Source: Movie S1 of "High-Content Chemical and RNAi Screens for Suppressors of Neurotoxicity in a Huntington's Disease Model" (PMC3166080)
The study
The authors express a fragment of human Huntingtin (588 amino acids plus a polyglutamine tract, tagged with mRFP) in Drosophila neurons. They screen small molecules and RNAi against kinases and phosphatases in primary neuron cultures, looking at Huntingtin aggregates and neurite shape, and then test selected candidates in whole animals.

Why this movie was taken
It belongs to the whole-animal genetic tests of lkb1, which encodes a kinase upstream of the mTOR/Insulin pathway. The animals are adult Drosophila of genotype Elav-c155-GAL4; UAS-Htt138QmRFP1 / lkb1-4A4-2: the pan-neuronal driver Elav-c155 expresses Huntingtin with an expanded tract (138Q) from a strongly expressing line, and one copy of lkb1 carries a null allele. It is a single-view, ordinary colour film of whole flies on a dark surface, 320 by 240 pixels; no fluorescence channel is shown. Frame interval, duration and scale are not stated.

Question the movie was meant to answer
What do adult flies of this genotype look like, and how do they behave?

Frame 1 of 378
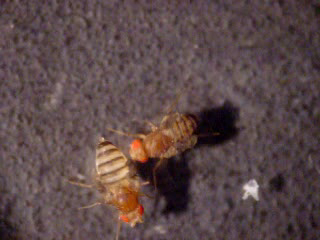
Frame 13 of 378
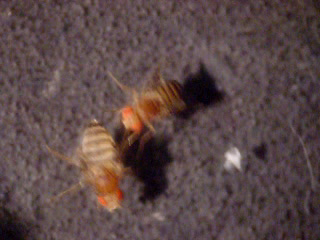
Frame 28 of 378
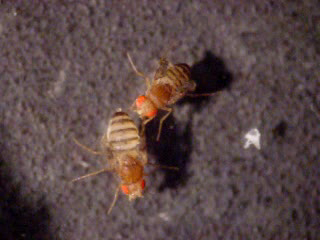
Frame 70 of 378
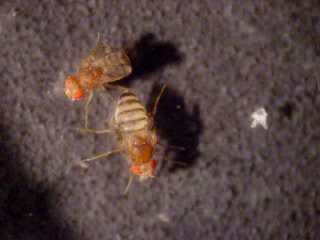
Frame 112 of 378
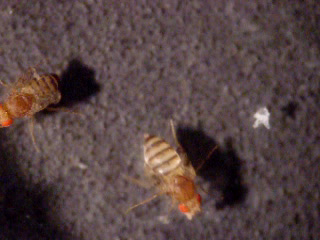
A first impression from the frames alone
Shared failure of wing expansion in flies with a dark-banded abdomen and working legs. Seen: no clearly visible fly has a flat wing blade. The first male has wrinkled flaps, the third fly has thick grey pads, and the female has small folded pads. Abdominal bands are dark, the female's thorax is brown, and all three walk or stand. Known: wing expansion after eclosion depends on bursicon-releasing neurons and a motor programme of abdominal contraction and air swallowing. Inference: the neurons or circuit for this once-only programme may be more vulnerable to pan-neuronal Htt138Q (with one lkb1 copy lost) than leg circuits are. The background does not mention a wing defect. The cause cannot be assigned to Huntingtin, lkb1, the combination or rearing conditions.

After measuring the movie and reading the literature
Rescued Huntington-model flies never inflate their wings
All three flies in this Huntington's disease model film move about with wings still folded into small wrinkled pads, a defect the authors already state in their text and in the legend of this movie; its cause is untested.

What cannot be tested comes first: nothing in this film or paper assigns the wing defect to a cause. There is no second movie, no wing score in a control genotype, no bursicon stain and no film of the hour after eclosion.

The observation itself is sound. In 3 of 3 clearly visible flies the wings are short crumpled pads: the first male, the third fly and the female. A fly on the plastic edge has them too but is probably the third fly again. Hand-placed landmarks give pads of 0.31-0.60 of body length, against roughly one for a normal wing. There is no normal fly to calibrate this, and the largest value leaves room for partial expansion. All three flies move relative to fixed debris: about 2 body lengths for the male, 1.7 for the female, and a shorter tracked move for the third before it leaves the field. Gait was not measured.

The source paper already says this. Its Results state that lkb1 heterozygotes with Htt138Q 'do not inflate their wings', and the legend of this movie says they 'are unable to unfurl and inflate' them. Fig. 5C shows it. Nothing is new in the observation.

The likeliest cause is incomplete rescue. Without lkb1 loss no adults emerged from 83 pupae; with this allele 3.7% of 81 did, with unchanged Htt138Q. Wing expansion is the next neuron-driven step. Damage to CCAP/bursicon neurons is known to give viable adults with folded wings. That these neurons fail here is inference. One finding goes against complete loss of the hormone signal: bursicon-receptor mutants also fail to tan, yet the female and first male have brown thoraces. The third fly is paler, which leaves its age less certain.

The reader's stronger idea, that this circuit is more vulnerable than leg circuits, is not shown. Expansion happens once, so equal damage could abolish it while walking survives, and escapers are selected for being able to emerge.

The rescuing mutation could contribute: TOR activation in bursicon neurons blocks expansion in 100 of 100 flies, and lkb1 restrains TOR. Climbing of driver;lkb1 flies matches driver alone, but their wings are not described.

Ten searches found no test of Huntingtin in bursicon neurons. Scoring wings in driver;lkb1/+ flies and Df(3L)vin7 escapers would decide most of this. The finding is real, already in print, and scores low.

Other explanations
1. lkb1 loss itself, or with Htt, disturbs TOR in bursicon neurons, about 15%. For: Rheb activation of TOR there blocked expansion (n=100), TSC1 RNAi gave 36% unexpanded of 14. Against: only one copy lost; driver;lkb1 climbs like driver, though wings there are not described. 
2. Trapping, slow eclosion or rearing damage, about 12%. For: very few flies get out. Against: pads on both sides in both sexes. 
3. Filmed before expansion, about 5%. For: third fly paler, no ages given. Against: authors write 'unable to'; two of three flies look tanned. 
4. Wing marker or wing-development mutation, about 3%. Curly wings are full-size (established knowledge). 
5. Image artefact: excluded by sharp frames from several angles.

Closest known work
PMC3166080 (opened): the nearest; same flies, same movie, same observation in words. Nothing new is left in the observation; only the cause is open. 
PMC3892163 (opened): FOXO in CCAP/bursicon neurons gives folded wings in 122 of 122 flies and loss of bursicon-positive cells; TOR activation blocks expansion. Same phenotype; no Huntingtin or lkb1 in passages read. 
PMC2942807 (opened): bursicon-receptor loss gives unexpanded wings and untanned cuticle; CCAP-neuron killing gives pupal death or unexpanded adults. Differs: two of our flies look tanned. 
PMC5500141 (opened): elav shep RNAi gives pupal lethality, burs-Gal4 weak wing defects; different gene. 
PMC5390904 (opened): neuronal caz/FUS loss gives eclosion failure and 7.5% escapers; wings not mentioned in passages found. 
PMC3701666, PMC10562706, PMC13355796 (opened): fly Huntingtin models, no wing-expansion result in passages found. 
PMC6936260 (abstract only): CCAP-neuron control of post-eclosion maturation.

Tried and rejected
Blur, pose and repeated frames as causes. Counting the fly at the edge as a fourth animal: track broken. Sex or severity grading (0.31 female, 0.41-0.60 others): one female, foreshortened pads. Complete bursicon loss: disfavoured by the brown thorax in two flies. Walking speed: no time scale given; only displacement relative to debris was measured.

